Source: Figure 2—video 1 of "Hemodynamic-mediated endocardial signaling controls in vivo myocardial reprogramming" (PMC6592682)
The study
The authors destroy ventricular heart muscle cells in zebrafish larvae with a drug-activated toxin system (vmhc:mCherry-NTR plus metronidazole). They ask whether injury changes blood flow inside the heart and whether flow affects repair.

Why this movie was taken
It is the uninjured control for a matching movie of a ventricle-ablated heart. It shows a live gata1:DsRed larva at 6 days post-fertilization; DsRed labels red blood cells, shown here in grey. The caption names only gata1:DsRed; the methods suggest controls may also carry vmhc:mCherry-NTR (ventricular muscle), so this is unsure. Single panel, 512 × 128 pixels, with no labels marking chambers or orientation. High-speed resonance-scanning confocal, recorded at 50–100 frames per second; described as a maximum projection of 10 planes 10 µm apart, played at 24 frames per second. The exact real frame interval and the scale are not given.

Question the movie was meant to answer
How do red blood cells move through the uninjured heart, and in which direction, over the cardiac cycle?

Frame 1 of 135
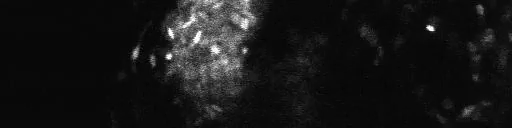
A 6-day zebrafish heart pumps blood through two chambers in series: venous blood enters the atrium, crosses the atrioventricular canal into the ventricle, and leaves through the outflow tract. The muscle of each chamber contracts in turn, a few times per second, and valve leaflets, still maturing at this age, limit backflow. Red blood cells carry DsRed under the gata1 promoter, so they act as natural flow tracers. The endocardium lining the chambers is known from other work to respond to flow through genes such as klf2a and through Notch signalling (PMC6831700, PMC10817848). The study asks whether losing ventricular muscle disturbs this flow and whether flow affects repair; this uninjured heart supplies the baseline.

At this moment, one blood-rich compartment holds a broad, hazy pool of signal with brighter cells inside it, probably a filled chamber. Some cells appear elongated, which could reflect movement during the scan or simply their flattened, oval shape seen edge-on. The region beside the pool carries only a faint haze, as either tissue or an almost empty second chamber would, while scattered cells farther away probably lie in vessels or another part of the circulation. If vmhc:mCherry-NTR is present, ventricular muscle could contribute to the haze. A single frame cannot establish chamber identity, cardiac phase or flow direction; repeated filling and emptying should help.

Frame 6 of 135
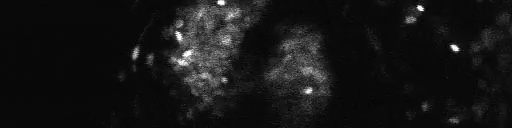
The heart is moving from one phase of its cycle to the next: a second chamber fills while the first gives up some of its volume. Red cells are sparse in the second compartment at the start, then accumulate there steadily until it holds a broad pool. Over the same interval the first pool narrows, its side facing the second chamber drawing back, though it stays well filled. The dim area beside the first pool was therefore probably a nearly empty chamber rather than tissue.

Two explanations fit: the atrium contracting into a relaxing ventricle, or the ventricle ejecting while venous blood refills the atrium. No cells can be followed across the gap between the pools, so chamber identity and flow direction remain open. The haze appearing as the second chamber fills suggests that, there at least, it is largely blurred blood. A few cells beside the first pool's outer edge hardly move, so they probably lie outside the main stream.

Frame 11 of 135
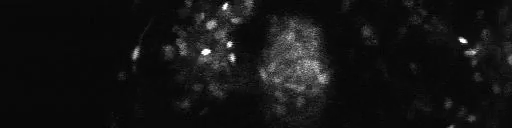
The first chamber is now emptying while the second goes on filling. The dense pool in the first thins until single red cells stand apart, with only modest inward movement of its outline, while the second becomes more tightly packed and slightly broader. The haze in the first largely disappears with the cells, so it too was mainly blood; any ventricular mCherry would add little here.

A bright red cell in the first chamber appears to run along the side facing the second, toward the end where the pool leaves the field, rather than across the gap. That tilts me toward a ventricle ejecting while an atrium refills, though the atrioventricular canal could lie outside the view.

Farther off, a pair of cells travels steadily away from both chambers, probably in a vessel. Of the cells beside the first chamber's outer edge, one now drifts inward, perhaps carried by the contracting wall, while the thin, elongated one stays fixed.

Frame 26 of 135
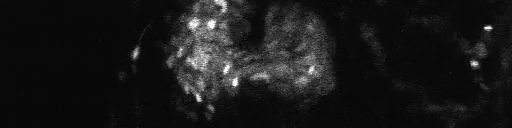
The atrium is now filling the ventricle, and this settles the identity of the chambers. The first chamber emptied further, to scattered cells, while the second stayed full. Then blood bridged the gap, from about frame 21: a stream appeared at the second chamber's near side, broadened, and the first chamber quickly packed with cells as the second became less dense. The second is therefore the atrium, the first the ventricle, and the passage the atrioventricular canal, which lies in view after all.

The canal probably stayed closed until ventricular pressure fell below atrial pressure, although the valve leaflets are unlabelled. Before it opened, cells in the ventricular body barely moved, but the outflow end brightened about twofold between frames 15 and 18. That blood did not cross the canal; it may have slipped back from the outflow tract before the outflow valve shut, or simply moved into focus as the muscle relaxed.

The atrium's far end dims and draws in from about frame 23, so its muscle may have begun to push, but its width hardly changes; ventricular relaxation could also contribute. Cells in the distant vessels crept along during the pause, consistent with arterial flow slowing between ejections.

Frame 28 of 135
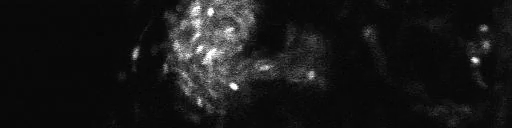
The atrium is now contracting, driving the late part of ventricular filling. Earlier its width had barely changed, leaving ventricular relaxation as a possible main cause; now its blood pool collapses within two frames, both ends drawing in toward the level of the canal and its outflow-side half narrowing to about a third of its width, while the part facing the canal narrows by only about a fifth. The pool dims as cells leave. Its muscle is probably squeezing the lumen toward the outlet, since passive drainage would be unlikely to collapse it this fast.

The ventricle takes up this blood: its densely packed pool bulges toward the atrium while its opposite side moves little, so the wall facing the atrium yields most. Red cells still bridge the atrioventricular canal, indicating that it remains open. Inside the ventricle, cells change position too much between frames to be followed singly, and their curved arrangement hints at swirling inflow without proving it.

Cells in the distant vessels barely move, as expected before the next ejection.

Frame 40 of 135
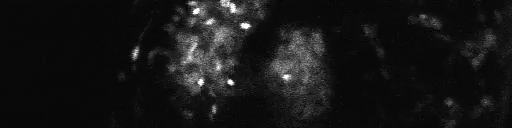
The heart has passed from the end of atrial contraction into ventricular ejection. The atrium squeezed out nearly all its red cells, the stream through the atrioventricular canal thinned and vanished, and the ventricle briefly stayed full and almost unchanged. This pause fits the conduction delay at the canal plus early ventricular pressure build-up, though neither is measured.

The ventricle then began to eject, at about frames 35–36: its pool thinned into separate cells, and its apical end and canal-facing side drew in, consistent with exit toward the end beyond the field. The atrium began refilling within a frame of this, while the canal stayed dark, so backflow is not apparent. The refill is probably venous: it spreads from the atrial end level with the ventricular apex and reaches the opposite end several frames later, so the inlet probably lies near or beyond that first end. Cells in the distant vessels, nearly still before, were abruptly displaced and replaced as ejection began, supporting an arterial pulse.

This repeats the opening phase, suggesting about 33 frames per beat. Every fifth frame repeats the one before it, so a beat spans about 26 recorded frames, or roughly 1.9–3.8 beats per second if no recorded frames were skipped.

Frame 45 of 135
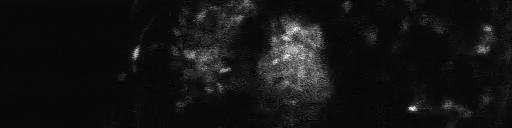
The ventricle continues to eject, and its flow direction is now clearer. A bright red cell on its canal-facing side can be followed for several frames toward the end where the pool leaves the field, passing the gap without crossing into the atrium. Another, near the opposite end, moves into the chamber the same way, probably swept up from the apex. This supports an outflow tract beyond the field at that end. The pool dims and breaks up, but enough cells remain that ejection is not complete.

The atrium refills meanwhile: its pool brightens, and its edge facing the ventricle advances as that side of the ventricle draws back. Venous pressure probably drives the filling; the shrinking ventricle could also help by making room or pulling the canal region, but that is a guess. No stream bridges the canal, so backflow is still not apparent, consistent with closed leaflets.

Red cells in the distant vessels keep being displaced, as expected while the pulse lasts.

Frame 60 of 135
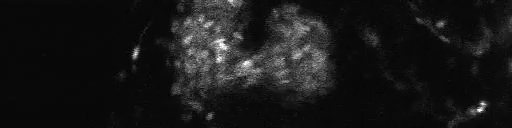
The heart has finished ventricular ejection and begun filling again, repeating the sequence seen around frame 26, about 34 frames earlier, which supports the beat length I estimated. The ventricle first empties to scattered red cells; one bright leftover then drifts only slightly, as expected when ejection is ending and the muscle is relaxing. The outflow end brightens modestly over frames 49–53, while the canal is still dark, as it did in the previous beat; slight return from the outflow tract and movement of cells into focus both remain possible.

Filling through the canal starts gently: a single bright cell appears there, followed by others deeper in the ventricle. These cells lie first toward the apex, then along the outer wall, suggesting that inflow curves around the chamber, although matching cells between frames is uncertain. The atrium still looks full, so ventricular relaxation probably draws in this early blood.

Filling then quickens: a broad stream bridges the canal and the ventricle packs with cells, while the atrium dims, first at its far end, which draws in from about frame 57, probably as its contraction begins. Cells in the distant vessels creep forward, consistent with arterial flow fading between ejections.

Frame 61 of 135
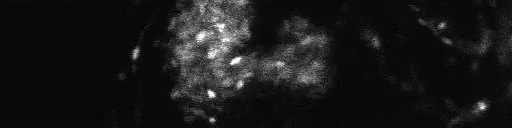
The atrium is now clearly contracting and pushing late-diastolic blood into the ventricle, confirming the contraction I only called probable at frame 60. In one frame, its pool dims and shrinks, losing over a third of its width in the outflow-side half, where the end also draws back, while the part facing the canal and the far end change little. So rapid a loss, perhaps 10–20 ms if no recorded frames were skipped, fits active squeezing better than passive drainage.

The ventricle takes up the blood: its pool becomes denser and its wall beside the canal bulges slightly toward the atrium, as in the previous beat, suggesting that this relaxed wall yields readily. Red cells still bridge the atrioventricular canal, so it remains open. A bright cell at the ventricular mouth may be the one seen slightly nearer the atrium a frame earlier, but the bright cells deeper inside have rearranged too much to match, so the inflow path stays uncertain.

Cells in the distant vessels shift only slightly, consistent with the lull before ejection.

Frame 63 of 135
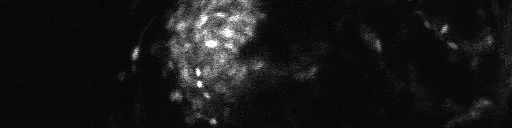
The atrium is finishing its contraction and completes ventricular filling. Its blood pool first collapses to a narrow band leading through the atrioventricular canal, then to a faint remnant within about two frames, so the muscle is probably squeezing the lumen nearly shut. Red cells in that band blur into streaks along the canal, as fast flow during the scan would produce. The stream then thins to a few cells near the ventricular mouth; inflow is fading, but valve closure cannot be judged.

The ventricle holds this late blood as a dense pool, its canal-facing wall bulging further above the inlet while its outer side barely moves. Bright cells form an arc around a dimmer centre, and two near the apex shift toward the outer wall. This strengthens the case for inflow curling through the chamber, though matching remains uncertain and a full vortex is not shown. Distant vessel cells shift only slightly, so no ejection pulse is evident.

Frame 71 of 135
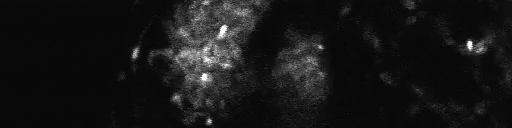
The heart has passed from the end of atrial contraction into ventricular ejection, with a short pause between. The ventricle stays full at first: its red cells hold almost the same places through about frame 66, as expected while excitation is delayed at the canal and ventricular pressure builds, though neither is measured.

Ejection and atrial refilling then start together, around frames 67–68. The ventricular pool first dims at its outflow end in the same frames in which faint signal returns to the atrium, although most of the ventricle is still densely packed. Atrial relaxation and venous return probably contribute to this filling, but the timing cannot exclude help from the shrinking ventricle.

By frames 70–71 ejection is obvious: the pool dims throughout, the bulge beside the canal draws back, and two bright cells near the apex move toward the outflow end. Another cell nearer that end appears elongated along the same path, consistent with faster flow during the scan.

Cells in the distant vessels are abruptly displaced then, again supporting an arterial pulse, while the canal stays dark with no visible backflow.

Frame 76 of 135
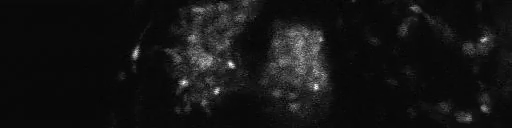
The ventricle is in mid-ejection, with blood moving fastest toward its outlet. Red cells near the apex can be followed throughout: one by the outer wall and one at the tip creep toward the outflow end and inward, probably carried partly by the contracting wall. A bright cell on the canal-facing side shifts modestly at first, then probably reappears near the outflow end about two frames later. That gradient is expected when a chamber narrows toward one exit, because blood from the whole lumen converges there. The pool thins into separate cells and the canal-facing side draws in, but many cells remain, so ejection is incomplete.

The atrium keeps refilling, its pool brightening and expanding toward the ventricle. Separate cells appear near its far end, possibly venous arrivals, though no inlet is visible. No stream bridges the atrioventricular canal, so backflow remains unseen. Distant vessel cells keep being displaced, as expected while the arterial pulse lasts.

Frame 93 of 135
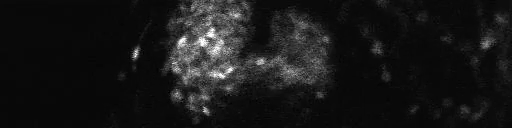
The heart has finished ventricular ejection, relaxed and refilled the ventricle in a third beat, again about 33 frames after the matching phase. The ventricle thins to a few bright red cells, which edge inward from the apex until about frame 85. By frame 87 two of them have slipped back slightly toward the apex and outer wall, before a clear stream crosses the canal. The outflow end also brightens between frames 82 and 87 while the canal is dark. The small reversal probably marks the wall starting to recoil; slight return of blood from the outflow tract could also push the cells, though brightening alone does not show direction.

Blood bridges the atrioventricular canal by frame 90, yet three bright cells deeper in the atrium hold nearly the same places from frame 85 to 90. Blood nearest the canal thus seems to leave first, favouring ventricular relaxation as the early driver. This stage is small: the ventricle has regained under a fifth of its signal by frame 90. Both ends of the atrium then dim, and by frame 93 the ventricle is packed and the far end has drawn in toward the canal, so atrial contraction has probably joined in and drives most of the filling.

A cell pair in the distant vessels only creeps after frame 85, consistent with fading arterial flow.

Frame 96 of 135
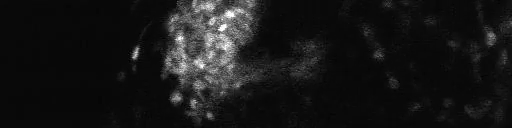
The atrium is now clearly contracting, topping up the ventricle about 33 frames after the same phase of the previous beat. Its pool shrinks and dims to a faint remnant at the level of the canal over three frames, drawing in from its sides and from its outflow-side end, while its far end, already drawn in, moves little at first. The muscle is probably squeezing the remaining lumen toward the outlet. A cell beside the atrial wall appears to reach a position nearer the canal two frames later, stretched along its path; if it is the same cell, it shows blood being swept along the wall toward the outlet. A faint stream still bridges the atrioventricular canal, so it remains open.

The ventricle accommodates this blood by bulging again on its canal-facing side toward the outflow end. Its bright cells ring a dimmer centre, as in the last beat, which fits curling inflow without proving rotation. Cells at the apex barely shift, so late filling seems to stir that region little. Distant vessel cells only creep, with no new ejection pulse.

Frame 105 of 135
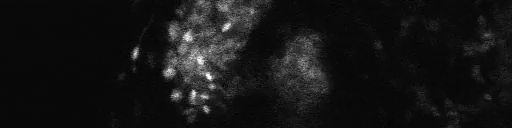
The heart has passed from atrial emptying through a brief pause into its next ventricular ejection. As inflow fades, the ventricular contents turn slightly. From about frame 97 to 100, a bright red cell by the outer wall moves toward the apex, while one nearer the canal-facing wall moves toward the outflow end, and the pool as a whole rotates the same way by only a degree or two per recorded frame. The ventricle shows a similar slow turn in the pauses after the two previous atrial contractions. Earlier, incoming blood had tended to turn the other way, from the canal past the apex and up the outer wall. The late turn is therefore probably not the jet's current carrying on; a rebound of the blood or a small twist of the chamber wall fits better.

The ring blurs as flow slows, and the outer-wall cell pauses around frames 101–102. It then moves back inward and toward the outflow end as contraction takes over, the pool breaks up, and distant vessel cells are displaced.

The atrium starts refilling at frames 101–102, just as the outflow end of the ventricle begins to dim, so refilling and ejection begin together. Only faint haze remains near the canal; substantial backflow is not evident.

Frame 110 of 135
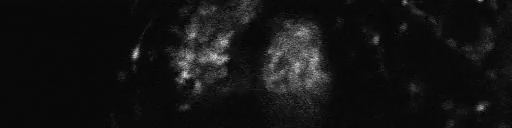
The ventricle is in mid-ejection, and the flow gradient I inferred at frame 76 now has better support. A bright red cell that starts near the apex, inside the lumen, probably moves toward the outflow end in lengthening steps from frame 105 to 108. A neighbour by the outer wall follows in the same direction but more slowly and drifts inward. The inner cell is probably swept by the accelerating stream, while the outer one mainly follows the contracting wall. By frame 110 the apex and canal-facing side have drawn in and the pool is patchier, with cells smeared, probably by fast motion during the scan, but ejection is incomplete.

The atrium keeps refilling, brightening and widening toward the ventricle. The faint haze near the atrioventricular canal fades without forming a stream, further weakening any case for substantial backflow. In the distant vessels, red cells are rapidly replaced and trace a curved path, consistent with a continuing arterial pulse.

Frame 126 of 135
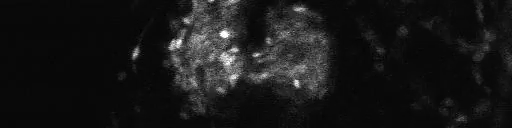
The heart has completed ventricular ejection and begun refilling for a fourth beat, about 33 frames after the same phase of the previous one. The ventricle thins until frame 115, leaving a pair of bright red cells near the apex and outer wall. They barely move until frame 118, then slip apexward by 121, repeating the reversal I linked to wall recoil. Two other sources could also push them: the outflow end brightens from frame 116, before the canal opens, and faint signal bridges the atrioventricular canal by frame 121.

The stream becomes clear at frame 123, packing the ventricle's apical half while two bright cells deep in the atrium hold their places, again favouring ventricular relaxation as the early driver. The atrium's far end starts to dim then, however, so its contraction may overlap. By frame 126 the ventricle has regained more than half its blood signal, red cells lie elongated along the canal, and the atrium has dimmed with its far end drawn in, so its contraction has probably begun.

In a distant vessel near the atrium, an elongated patch of one or more cells is almost stationary from frames 115 to 123, consistent with arterial flow fading as ejection ends.

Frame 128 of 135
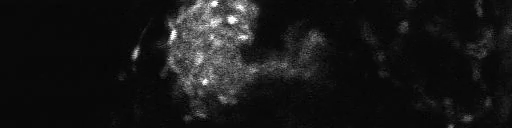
The atrium is squeezing most of its blood into the ventricle, beginning the late filling push for a fourth time, about 33 frames after the last. Its pool dims first, then collapses by frame 128 to a band through the open atrioventricular canal with a small pocket on the side away from the canal. Both ends have drawn in and the outflow-side half has lost more than half its width, so the lumen probably closes from its ends and sides toward the outlet. The ventricle packs with red cells and again bulges on its canal-facing side near the inlet, while its outer side hardly moves.

Inside, a bright cell near that bulging wall moves toward the outflow end in shortening steps, carried by flow, wall stretch or both. A cell by the outer wall also edges toward the outflow end, while one in the apical half probably shifts from the canal side toward the outer wall. The last two fit inflow curving from the canal past the apical half and up the outer wall, as at frame 60 and opposite to the slow turn of frames 97–100; cells at different depths may still take different routes. Distant vessel cells barely shift, as before earlier ejections.

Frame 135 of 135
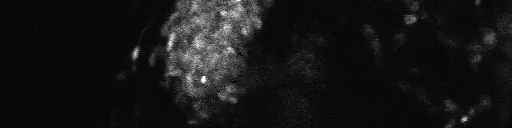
The heart completes a fourth atrial contraction and pauses with a full ventricle; the movie ends as the next ejection is just starting. The atrium squeezes its remaining pool to a thin streak through the canal by frame 130, then to scattered cells. By frame 135 the outflow end of the ventricle has begun to dim and a faint haze is spreading in the atrium, so ejection and refilling again seem to start together.

The ventricle bulges further at its outflow end. An outer-wall cell edges toward the apex while one on the canal-facing wall later shifts slightly toward the outflow end, and the pool turns slowly in the same sense as at frames 97–100. This slow turn has now followed all four atrial contractions. The bright cell near the apex stays put, and the rotation amounts to only a few degrees, so rebound or wall twist explains it at least as well as a vortex.

Distant vessel cells creep, then one may move faster, perhaps as the next pulse nears. Across the movie, the baseline is repeated atrium-to-ventricle filling, then ejection toward the unseen outflow, without evident substantial backflow through the canal; valve leaflets themselves remain unseen.

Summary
The larval heart moves blood through two chambers in series, each contracting in turn, and the DsRed-labelled red cells report the flow. The movie shows about four beats, each lasting 33 frames. Every fifth frame repeats the one before, so a beat spans about 26 recorded frames (1.9–3.8 beats per second if no recorded frames were skipped).

In each beat, the ventricle empties to scattered red cells (frames 1–15, 35–47, 67–81, 101–113) while the atrium refills and distant vessel cells are displaced, which suggests an arterial pulse where those vessels could be judged. Blood then bridges the atrioventricular canal (from about frames 21, 55, 88 and 121). The atrial pool soon collapses (frames 28, 61, 96 and 128), dimming at both ends before the part facing the canal, probably by active squeezing, and fills most of the ventricle, which bulges on its canal-facing side. A short pause with a full ventricle follows, consistent with conduction delay and pressure build-up. Ejection and atrial refilling then start together, within about a frame. The movie ends at frame 135 as the next ejection starts. Chamber identity and valve action are inferred from the sequence, since neither muscle nor leaflets are visibly marked.

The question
The movie answers most of the question clearly. Red cells pass from atrium to ventricle through the canal in diastole (frames 21–30, 55–63, 88–96, 121–130). In systole they move from the apex toward an outflow end beyond the field (frames 40–45, 71–76, 105–110), while the atrium refills from the end level with the ventricular apex. No returning stream crosses the canal, so substantial backflow there is not evident in this baseline heart.

The answer is partial in three respects. The outflow tract and venous inlet are not seen, so return from the outflow cannot be judged; the path of inflow within the ventricle is uncertain because cells move too far between frames; and a depth projection could hide small reverse flow.

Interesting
1. Blood in the ventricle may turn first one way, then slightly back. During inflow, motion tends to curve from the canal past the apex and up the outer wall (frames 27–30, 56–62, 122–130). In the pause after each atrial contraction the whole pool turns the other way by a few degrees (frames 31–33, 66–67, 97–100, 131–133). Confidence is moderate for the late turn, which recurs in all four beats, but low for its cause: blood rebounding and the chamber wall twisting would look alike. Faster single-plane imaging with a labelled wall would separate them.

2. Ventricular filling seems to have a small early stage and a large atrial one. Cells deep in the atrium hold their places while blood already crosses the canal (frames 88–90, 121–123), so ventricular relaxation may drive this early blood. The ventricle regains only about a tenth to a fifth of its signal before the atrium's ends begin to empty. Confidence is low to moderate, since the stages overlap. Imaging both chamber walls alongside the red cells would test it, as would briefly blocking atrial contraction optogenetically.

3. The outflow end of the ventricle brightens before the canal opens in every beat (frames 15–18, 49–53, 82–87, 116–121), while the rest of the chamber hardly changes. Slight return from the outflow tract before its valve closes is possible, but so is movement of cells into focus as the muscle relaxes; no cell was followed back in. Confidence is high for the brightening and low for its cause. Imaging the outflow valve and bulbus together with the ventricle would settle it.

